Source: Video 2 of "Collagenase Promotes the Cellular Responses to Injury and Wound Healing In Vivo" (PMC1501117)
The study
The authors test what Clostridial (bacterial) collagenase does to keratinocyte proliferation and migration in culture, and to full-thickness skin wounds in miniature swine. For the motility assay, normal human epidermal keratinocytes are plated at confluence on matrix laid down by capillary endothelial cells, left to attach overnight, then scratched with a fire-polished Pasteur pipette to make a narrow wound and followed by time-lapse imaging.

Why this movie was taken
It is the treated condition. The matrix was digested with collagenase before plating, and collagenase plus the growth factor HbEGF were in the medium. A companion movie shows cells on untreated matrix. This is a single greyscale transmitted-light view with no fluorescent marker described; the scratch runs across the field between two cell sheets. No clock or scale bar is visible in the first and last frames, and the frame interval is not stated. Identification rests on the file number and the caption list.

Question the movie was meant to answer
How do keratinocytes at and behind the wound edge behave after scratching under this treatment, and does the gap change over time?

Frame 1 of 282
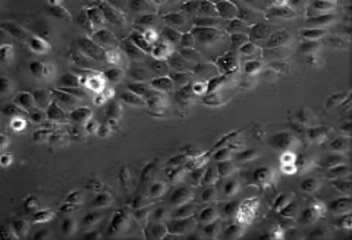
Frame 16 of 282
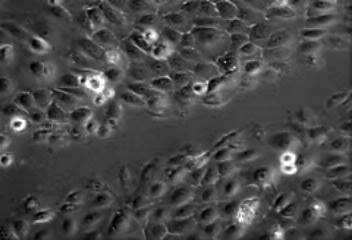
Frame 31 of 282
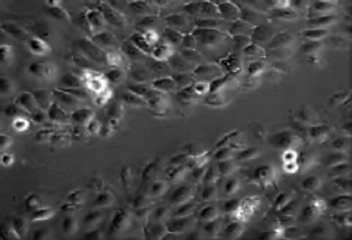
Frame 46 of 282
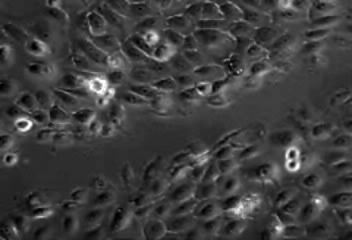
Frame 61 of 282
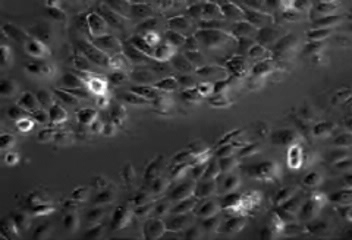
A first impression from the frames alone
The fastest cells form a band several rows behind the front, with compression ahead and thinning behind. Seen: the granular body and the flat attached cell with a round nucleus just ahead of it move about twice as far toward the gap as the front ahead of them. The small bright body deeper in the sheet also moves clearly less than they do, especially after about frame 97. Spacing therefore shrinks ahead of the fast band and grows behind it. By frames 257-282 cells deep in the lower sheet look larger and sparser. Known: in simple leader-driven migration, speed usually falls with distance from the edge. Inference: a zone of active crawling or spreading may sit inside the sheet and push a slower front. The summary notes that followers outrun the fronts, but not that motion falls off again farther back.

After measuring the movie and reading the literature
Cells behind a scratch wound outrun its edge
In this scratch wound 9 of 9 tracked skin cells a few rows back moved toward the gap faster than the typical edge cell, but tracking single cells did not confirm that speed drops again farther back.

The first reader proposed that the fastest cells form a band several rows behind the wound front, with slower cells both ahead of and behind it, and that this band may push the front. The decisive test named with the claim was to track attached cells. I ran it, and the band did not pass: among cells 75-115 px back in the lower sheet, 0 of 4 were slower than the mid rows early and 3 of 7 late.

The other half of the claim did pass. Over 17 steps, 9 of 9 attached cells in the mid rows moved toward the gap faster than the median front cell, 1.78 against 1.29 px per step. The lag is strongest at the start (10 of 11 cells) and no longer significant later (7 of 10, then 8 of 11). The landmarks agree: 19.9 px for the front body, 34.4 for an attached cell behind it, 40.4 for the granular body. The granular body also outruns the tissue around it, so it overstates the contrast.

Dense flow, checked on synthetic motion, fills in the picture. Total displacement rises from 20 to about 34 px with depth and then levels off. In the first three steps speed rises with depth in 6 of 6 column blocks. Only from step 13 does a peak appear about 45-60 px back, with slower tissue behind in 5 of 6 blocks, and it is hardly visible at x 300-340. I treat the late band as suggested by flow and unconfirmed by cells.

Shortening near the front and growth in area deep in the sheet are seen in the flow, the latter mostly along the wound. The front value is biased by the empty gap, and the next rows back show no area loss. Cell density was not counted.

The front lag is not a treatment effect. It appears over the full span in the three other sheets (13 of 14, 8 of 8 and 4 of 5 mid cells), although the control upper sheet lacks it in its first half (4 of 10). A fall-off farther back appears late in that control sheet (4 of 4) and in neither of the other two.

Why the margin lags is untested. Damage by the pipette or weak protrusion, with intact cells behind spreading and crawling, is my inference; pushing was not measured. The paper says that cells farther back spread into new space, and its Fig 1 shows stills and covered area only. The nearest published work describes an interior pulse of acceleration behind scratch edges. What remains is a modest new case, from one movie per condition with a narrow view.

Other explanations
1. The first reader's reading: a band of fast crawlers that pushes the front. For: dense flow shows a late peak in 5 of 6 column blocks and the deep body lags. Against: cell tracking gives only 3 of 7 deep cells slower late and 0 of 4 early; plateau in the total; weak at x 300-340. Pushing needs force imaging or ablation, which cannot be run here. About 12%.
2. Bodies riding on the sheet create the band. For: the granular body moves 40.4 px against 32-34 around it. Against: the front lag and a late fall in flow remain without bright bodies. It inflates the effect; about 15% as the source of the apparent fall-off.
3. Local, uneven crawling with sideways flow, so that where the profile falls is chance. For: the fall appears late in the control upper sheet (4 of 4) but not in two other sheets, and at x 200-300 but hardly at 300-340. About 10%.
4. Stage drift. For: shared sideways drift of +1.4 to -0.7 px per step. Against: uniform drift cannot make a depth gradient. Below 3%.

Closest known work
Nearest: PMC4109844 (opened, passages). Control and HGF/SF-treated scratch wounds, DA3 and MDCK: acceleration and stretching form a pulse, low at the edge, higher behind, lower farther back, moving backward. Same: an interior maximum several rows back. Differs: acceleration and stretching, not speed, and here deep cells are fast from the first images. What is left as new: a measured front lag in human keratinocytes on endothelial matrix, with and without collagenase plus HbEGF.
PMC13404738 (opened, passages; preprint): followers compress and push the front, with traction evidence; mouse epicardial cells, growth-driven, many hours.
PMC13290391 (opened, passages): HB-EGF raises propulsion at the edge and in the bulk of HaCaT sheets; barrier removal, tensile sheet.
PMC3167843 (opened, passages): scratch assay shows no drop in speed just behind the edge; no faster rear in the passages read.
PMC5990758 (opened, passages): MDCK speed set by density, not distance to front.
PMC7723264 (opened, passages): in mouse skin cells nearer the wound are faster, in 0.5 mm bins; the opposite trend at a much larger scale. It cites Farooqui and Fenteany 2005 (not opened).
PMC8064576 (opened, passages): endothelium; no fast submarginal band in the passages read.

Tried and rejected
The late band is withdrawn as a confirmed result: dense flow suggests it (5 of 6 blocks) but cell tracking does not (3 of 7). My earlier statement that no other sheet shows an interior peak was wrong: the control upper sheet does late (4 of 4 deep cells slower). A first tracking script gave no output. Gap segmentation failed in later images, so only the first mask was used and the front was carried forward by flow; no gap-area claim. The last interval (271-282) was left out as a jump. Cell density was not counted because outlines are blurred. Traction imaging and ablation cannot be run on a finished movie.

